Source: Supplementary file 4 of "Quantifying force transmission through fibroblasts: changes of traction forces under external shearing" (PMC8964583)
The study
The authors apply a known shear force to the top of single mouse embryonic fibroblasts with a calibrated glass microneedle, and measure the traction forces under the cell from displaced beads in the gel, to ask how force passes through the cell to its adhesion sites.

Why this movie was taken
It is the phase contrast record of a shearing experiment, used to monitor the cell and the bending of the needle. The fibroblast had spread overnight on a fibronectin-coated polyacrylamide gel (about 16.5 kPa). The needle was inserted next to the nucleus, then moved horizontally against the nucleus at a set 5 µm/s. Single panel, greyscale, 40x objective; no fluorescence is shown (the cells express mNeonGreen-zyxin, an adhesion marker, imaged separately). 30 frames, about 1.2 s apart, clock 0 to 33.93 s. Scale bar 40 µm.

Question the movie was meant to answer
How do the cell, its attachment to the gel and the needle behave while the needle is moved against the nucleus, and when?

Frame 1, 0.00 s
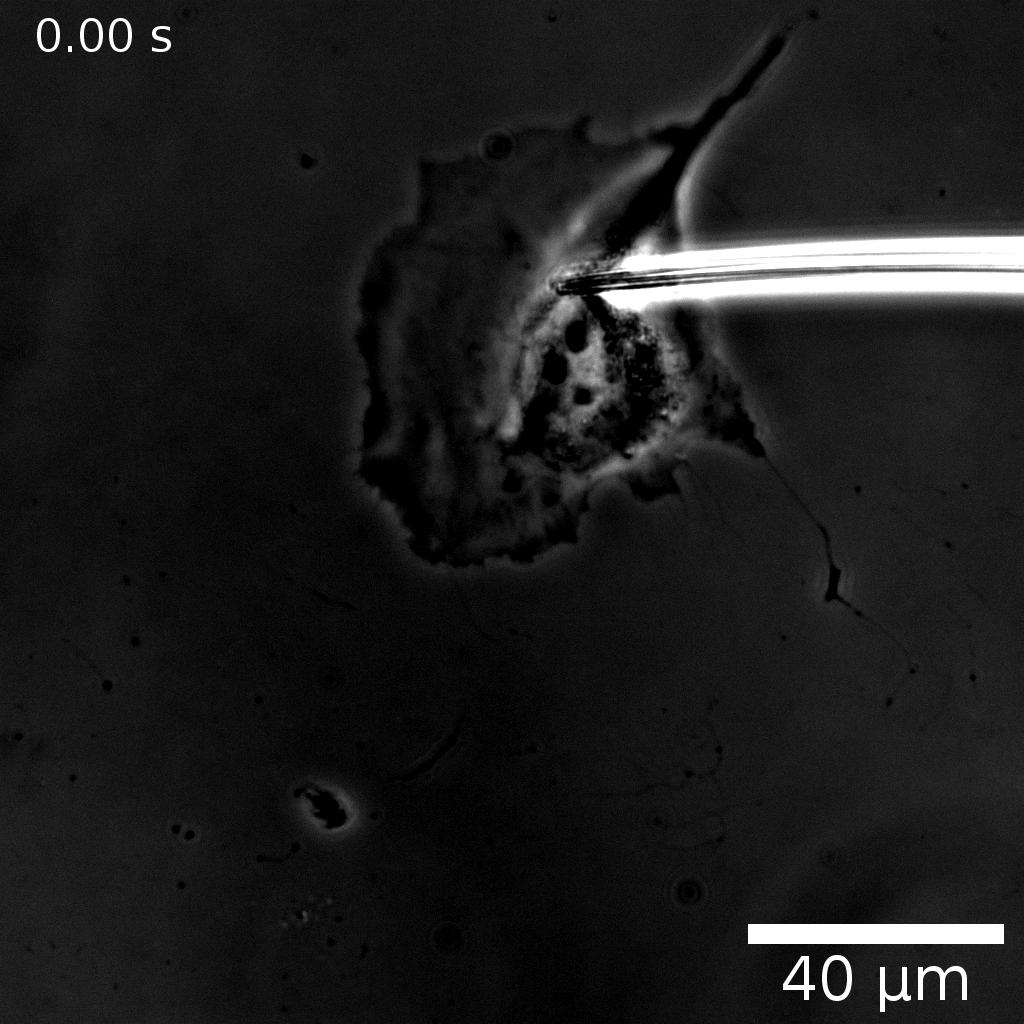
A single spread fibroblast is clamped to an elastic, fibronectin-coated gel, and the needle is in place to load it from above. In such cells, integrins at focal adhesions (where zyxin sits, not visible here) grip the fibronectin. Contractile actomyosin bundles pull on these sites, and the actin and intermediate filament networks tie into the nucleus through LINC complexes in its envelope. A push on the nucleus should therefore travel through the cytoskeleton to adhesions and into the gel. The experiment asks how much force passes along this route, where it arrives, and whether nucleus, cytoskeleton or adhesion gives way first.

The cell is still well anchored and polarised: a broad, thin lamella with a ragged margin spreads over one side, a thick tapered process extends from the opposite side past the needle, and a thin strand with a small swelling, probably a retraction fibre left by earlier movement, trails from another corner. The nucleus, recognisable by its dark nucleoli, lies among dense granular cytoplasm, probably rich in mitochondria and vesicles. The needle tip sits against its edge nearest the thick process. The shaft curves slightly, but one frame cannot tell existing load from the needle's natural shape, so this is the reference for later bending.

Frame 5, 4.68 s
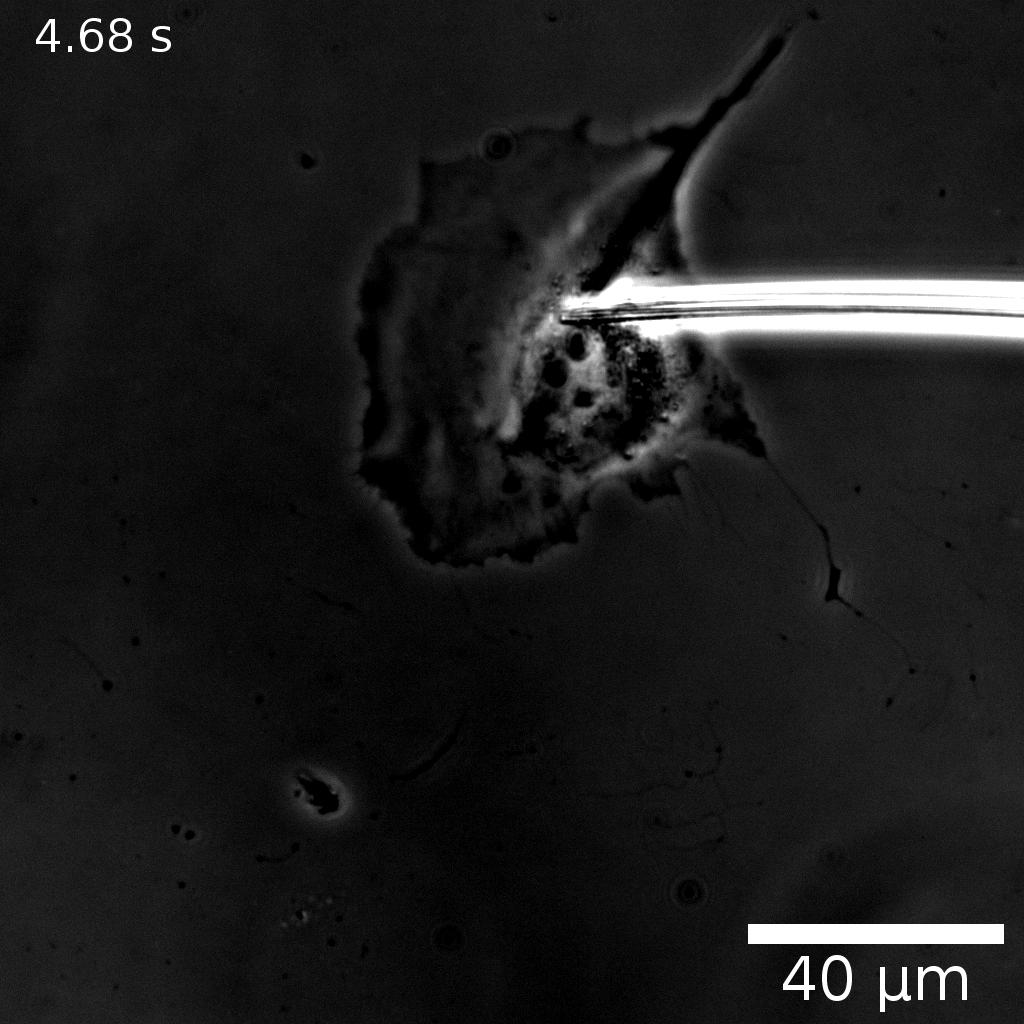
The needle is now loading the nucleus, which gives way locally while the cell's outline holds. The tip has advanced roughly 5 µm, slowly at first and then faster. The nucleolus nearest it has shifted about 1.5 µm in the push direction, the middle one about 0.7 µm and the farthest about 0.4 µm, so the nucleus is being squeezed along the push rather than carried along whole. Its lamina and chromatin, and the cytoskeleton caging it, probably resist both elastically and viscously on this timescale.

The visible shaft has moved about 2 µm farther than the tip, which is the first sign that the cell is pushing back and bending the needle. Behind the tip, the root of the thick process is drawn out or simply uncovered.

The lamella edge, process end and trailing fibre have not visibly moved, so no anchorage has detached. Force may already reach the adhesions, but gel strain this small would need the bead record.

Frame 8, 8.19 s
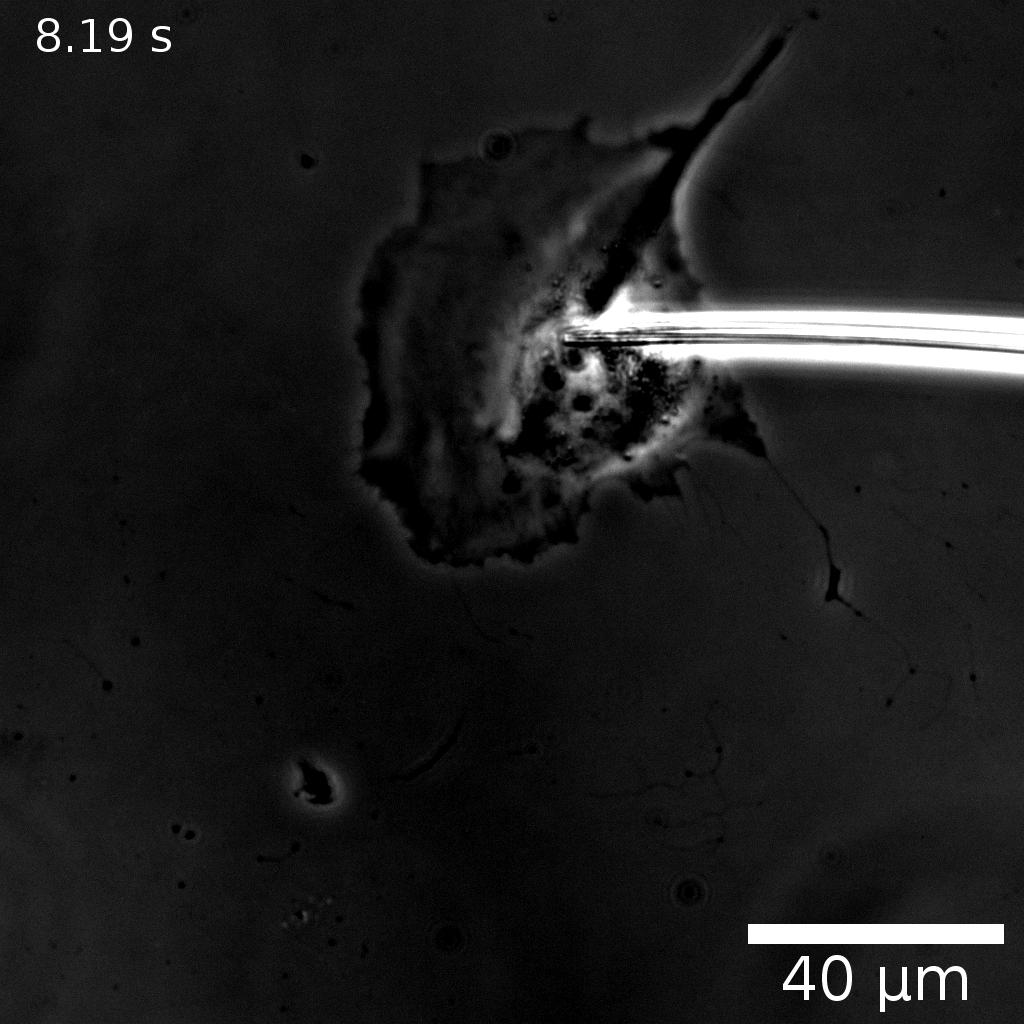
The nucleus keeps compressing under a rising load, and the adhesions still hold the cell's outline in place. The tip advances a further 3.5 to 4 µm at a fairly steady pace. The nearest nucleolus moves about 2 µm with it, the middle one about 1 µm and the farthest about 0.6 µm, so the nucleoli crowd together along the push. The farthest one now clearly shifts too, suggesting that strain has spread across the nucleus. The tip also closes on the nearest nucleolus, either by indenting the nucleus or by riding partly over it.

The cell's resistance is clearer now: the outer visible shaft advances 5 to 6 µm, about half as far again as the tip, so the needle is bending and storing force. The inner end of the thick process follows the tip, which favours real stretching there, probably of cytoskeleton pulled by the needle or nucleus, though the shaft also uncovers cell edge nearby.

The lamella margin, process end and trailing fibre stay put, with no visible detachment or sudden rebound.

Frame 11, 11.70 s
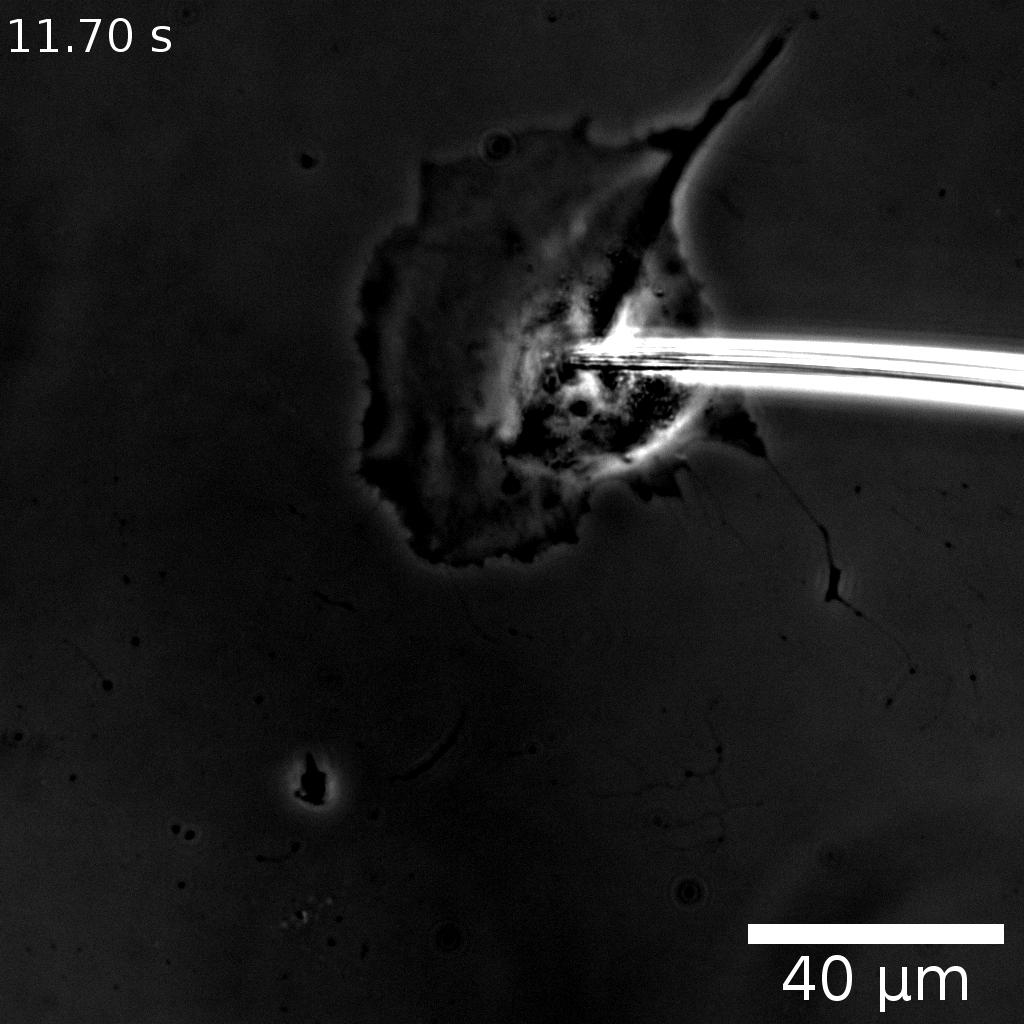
The cell is now passing the load beyond the nucleus into the cytoplasm ahead of it, and nothing has yet given way. The tip advances 3.5 to 4 µm, at nearly the same pace as before. The farthest nucleolus shifts about 1 µm, while the nearest is lost beside or under the tip, so the nucleus is still being squeezed but can no longer be followed evenly. The granular cytoplasm is pushed toward the cell edge ahead, and the bright halo along that side of the cell body strengthens steadily. This probably means the body is bulging and steepening there as displaced cytoplasm piles up.

Resistance still bends the needle: the outer visible shaft advances 5 to 6 µm, about half as far again as the tip. Behind it, the inner end of the thick process follows by about 4 µm and its root looks slimmer while its far end stays fixed, and granules beside the root are dragged by about 1 µm, strengthening the case for real stretching.

The lamella margin, the corner ahead of the push and the trailing fibre hold, so any slip at adhesions is too small to see here.

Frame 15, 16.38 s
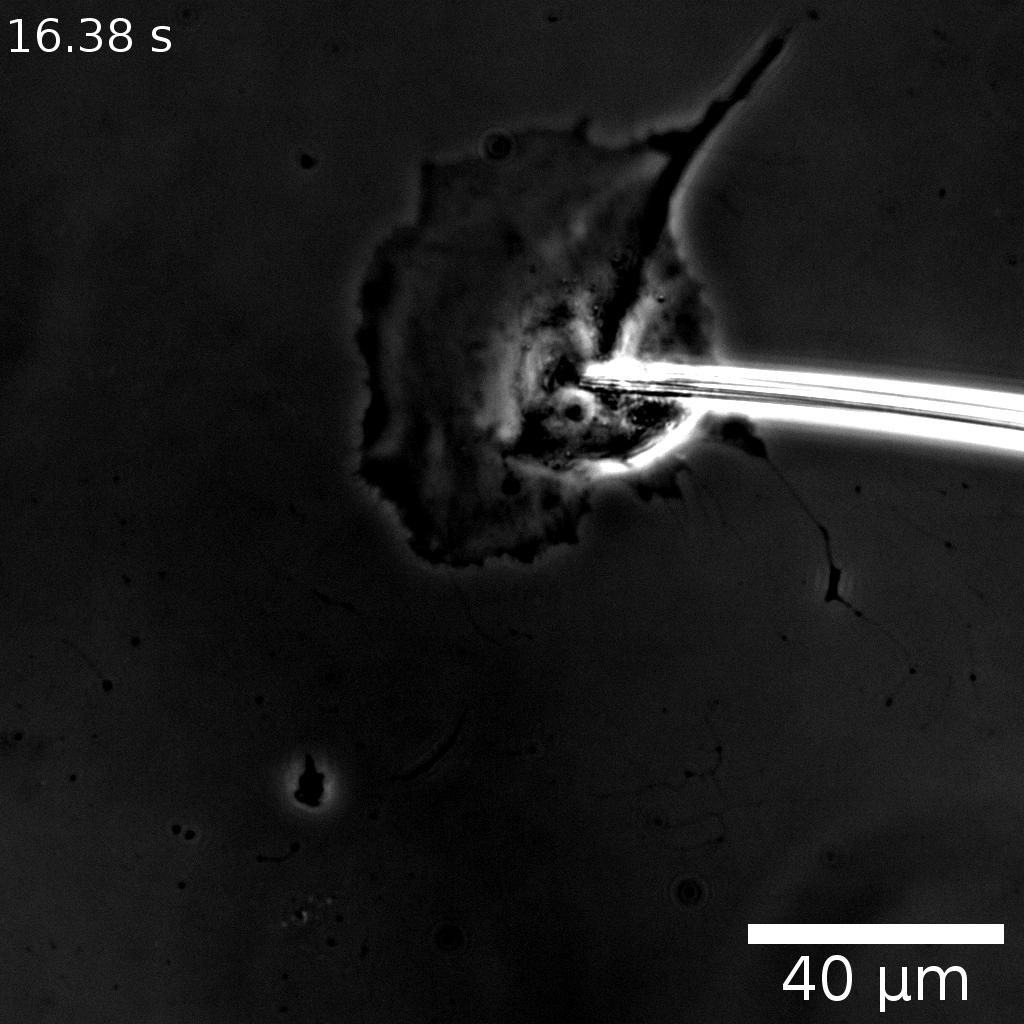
The cell is still resisting the push, but the needle's grip on the nucleus may be starting to shift. The tip advances about 3.5 µm, whereas the nucleolus still visible ahead of it moves only about 0.7 µm, has almost stopped by the end, and acquires a stronger bright ring. The tip also backs by more than 1 µm along the needle's axis. Bending alone could shorten its reach, but it could also be riding over the nuclear surface, so tip travel no longer measures nuclear compression alone.

The cytoplasm ahead is squeezed into a narrower band, and the bright halo at its edge sharpens, supporting a steepening bulge. The outer shaft advances about 6 µm at a steady pace, so bending and stored force keep growing without a drop.

Behind the tip, the process root follows by about 3 µm and granules beside it by about 1 µm, while its far end holds. Between the process base and the lamella, the concave free margin has bowed inward by a little over 0.5 µm since the start, a first sign that tension reaches the cell edge. The rest of the margin, the loaded corner and the trailing fibre stay put: the cell deforms internally before any visible detachment.

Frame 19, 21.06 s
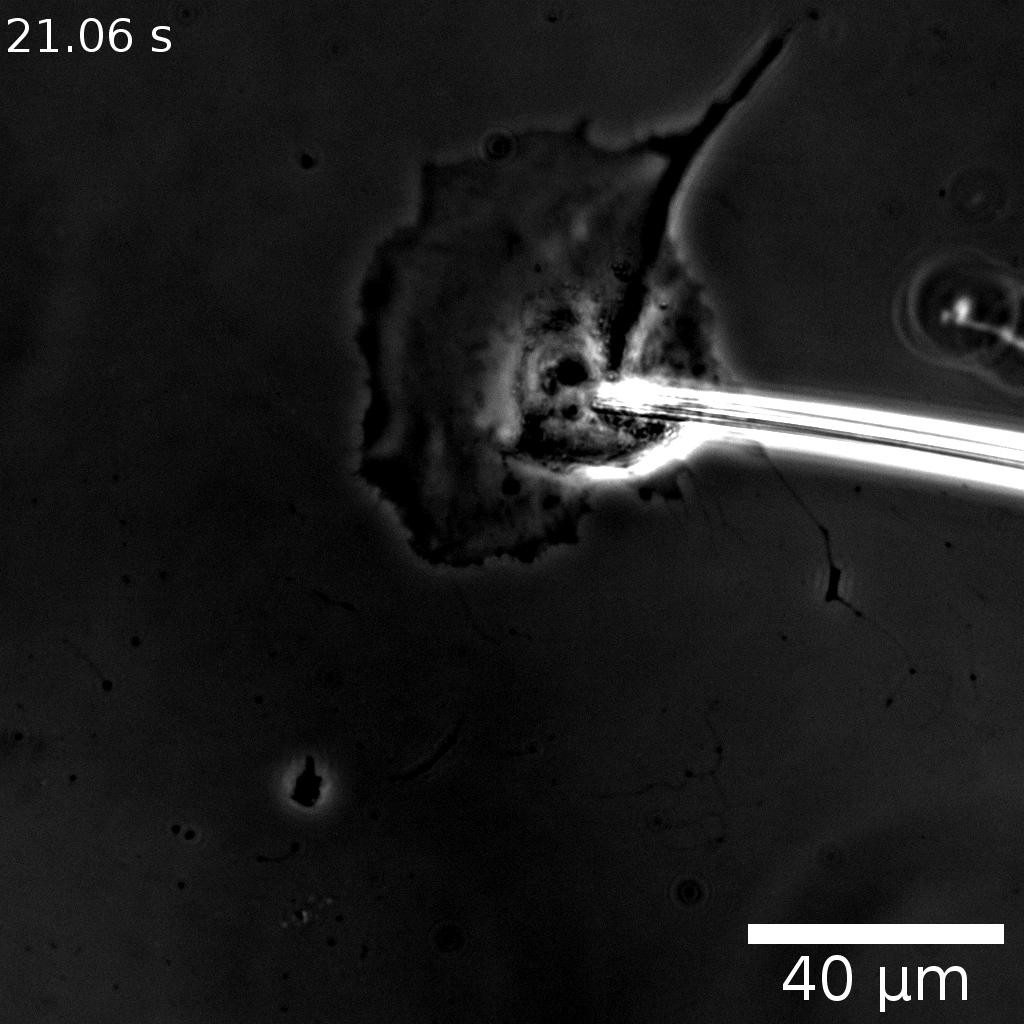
The needle is probably beginning to slide along or over the nucleus, while the cell as a whole still resists. The tip advances about 3 µm and backs another 2 µm or so along its axis, yet a dark body, probably the nucleolus lost earlier, emerges clearly behind it and moves less than 0.5 µm. The nucleolus ahead has stopped altogether, even slipping back by about 0.1 µm, and loses its bright ring. The nucleus therefore no longer follows the tip closely, although its surface could be deforming out of view.

The needle does not rebound: the outer shaft advances 5 to 6 µm, so bending keeps growing. The load may be passing increasingly to cytoskeleton and cytoplasm around the nucleus. Granules beside the process root move about 1 µm in the push direction, supporting real drag there, and the root's end follows by 2 to 3 µm.

The free margin beside the process base is drawn in a further 0.5 µm, while the far lamella margin, process end and outer trailing strand hold. The needle now covers the strand's base, so its attachment cannot be judged.

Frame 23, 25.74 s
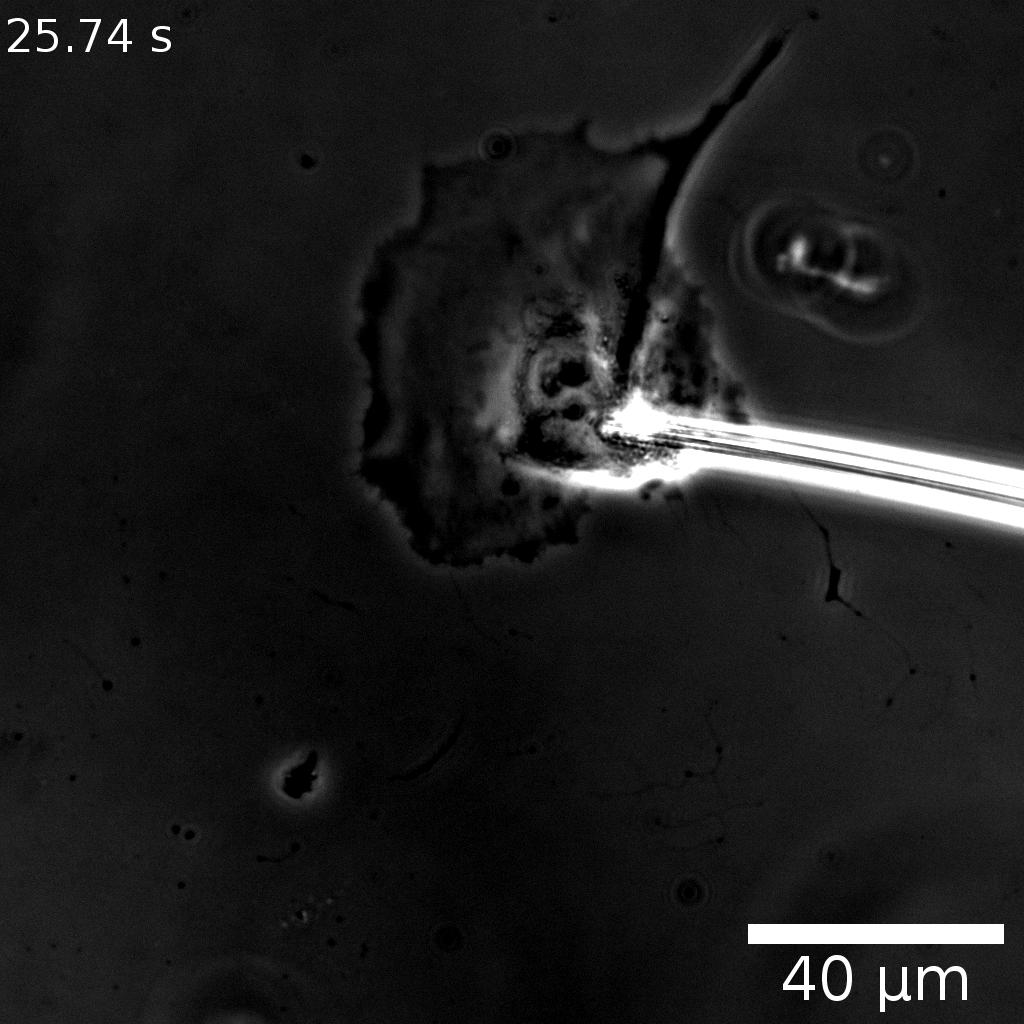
The needle is now mostly shearing the cytoplasm around the nucleus, and the nucleus itself has almost stopped following. The tip advances about 4 µm and backs another 1 µm or so along its axis, but the two visible nucleoli shift by less than 0.5 µm. That strengthens the case for sliding past or over the nucleus, although the nuclear surface next to the tip could still be deforming out of view.

The cell still resists: the outer shaft advances about 6 µm, so bending grows with no sudden rebound. In the last step, however, the shaft abruptly drops to about half its pace while the tip keeps moving, so the drive is probably slowing or stopping and the bending has stopped growing.

Ahead of the tip, the granular cytoplasm is squeezed further and the steep edge beside the needle bulges outward by roughly 3 µm. Behind it, granules beside the process root are dragged by about 2 µm, nearly twice as far as in the previous interval, so the process side is being coupled more firmly to the moving tip. The process end itself shifts by about 0.2 µm, barely detectable.

The far lamella margin and outer trailing strand hold, and nothing has visibly detached from the gel.

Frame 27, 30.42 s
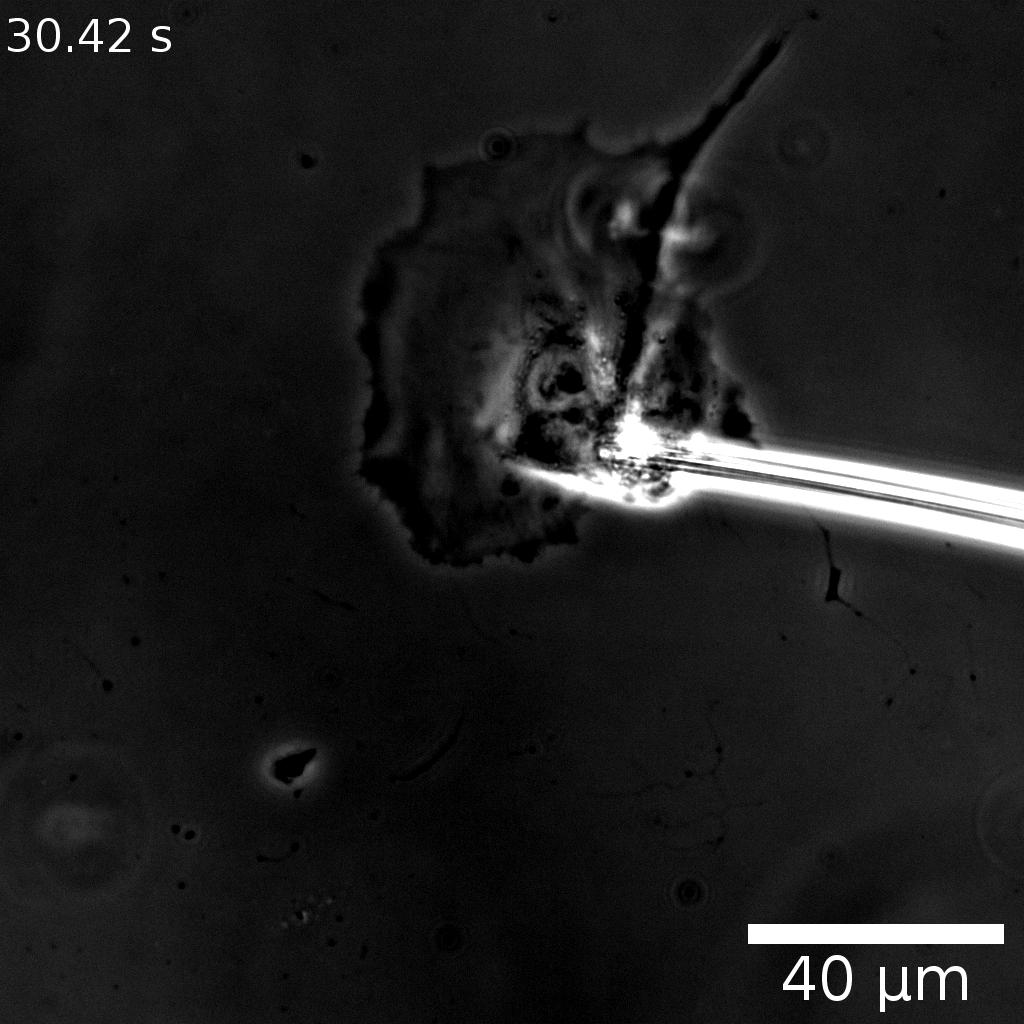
The cell is now yielding to force already stored in the needle. The outer shaft advances only about 3.3 µm, evenly at some 0.7 µm/s or half its earlier speed, while the tip keeps its pace and advances about 3.7 µm. Slow motion of the shaft that is slightly less than the tip's is what an unbending needle would show, so the drive has probably stopped and cell material is creeping under a nearly constant load. A sudden rupture should have made the tip spring forward, and it does not.

Cytoplasm ahead of the tip takes much of this strain: granules gather there and the steep edge bulges outward by another 3 µm or so, covering dark material that lay just beyond it. Behind the tip, granules on both sides of the process root advance by about 3 µm, nearly as far as the tip itself, so tip and process now move almost as one. The nucleoli start to follow again, by about 0.5 to 1 µm, so slip past the nucleus is not complete.

Tension therefore runs along the process: its far end creeps about 0.5 µm toward the cell body, by strain of the gel or slip of its adhesions, and the free margin beside its base bows in further. The far lamella margin and the swelling on the trailing strand hold.

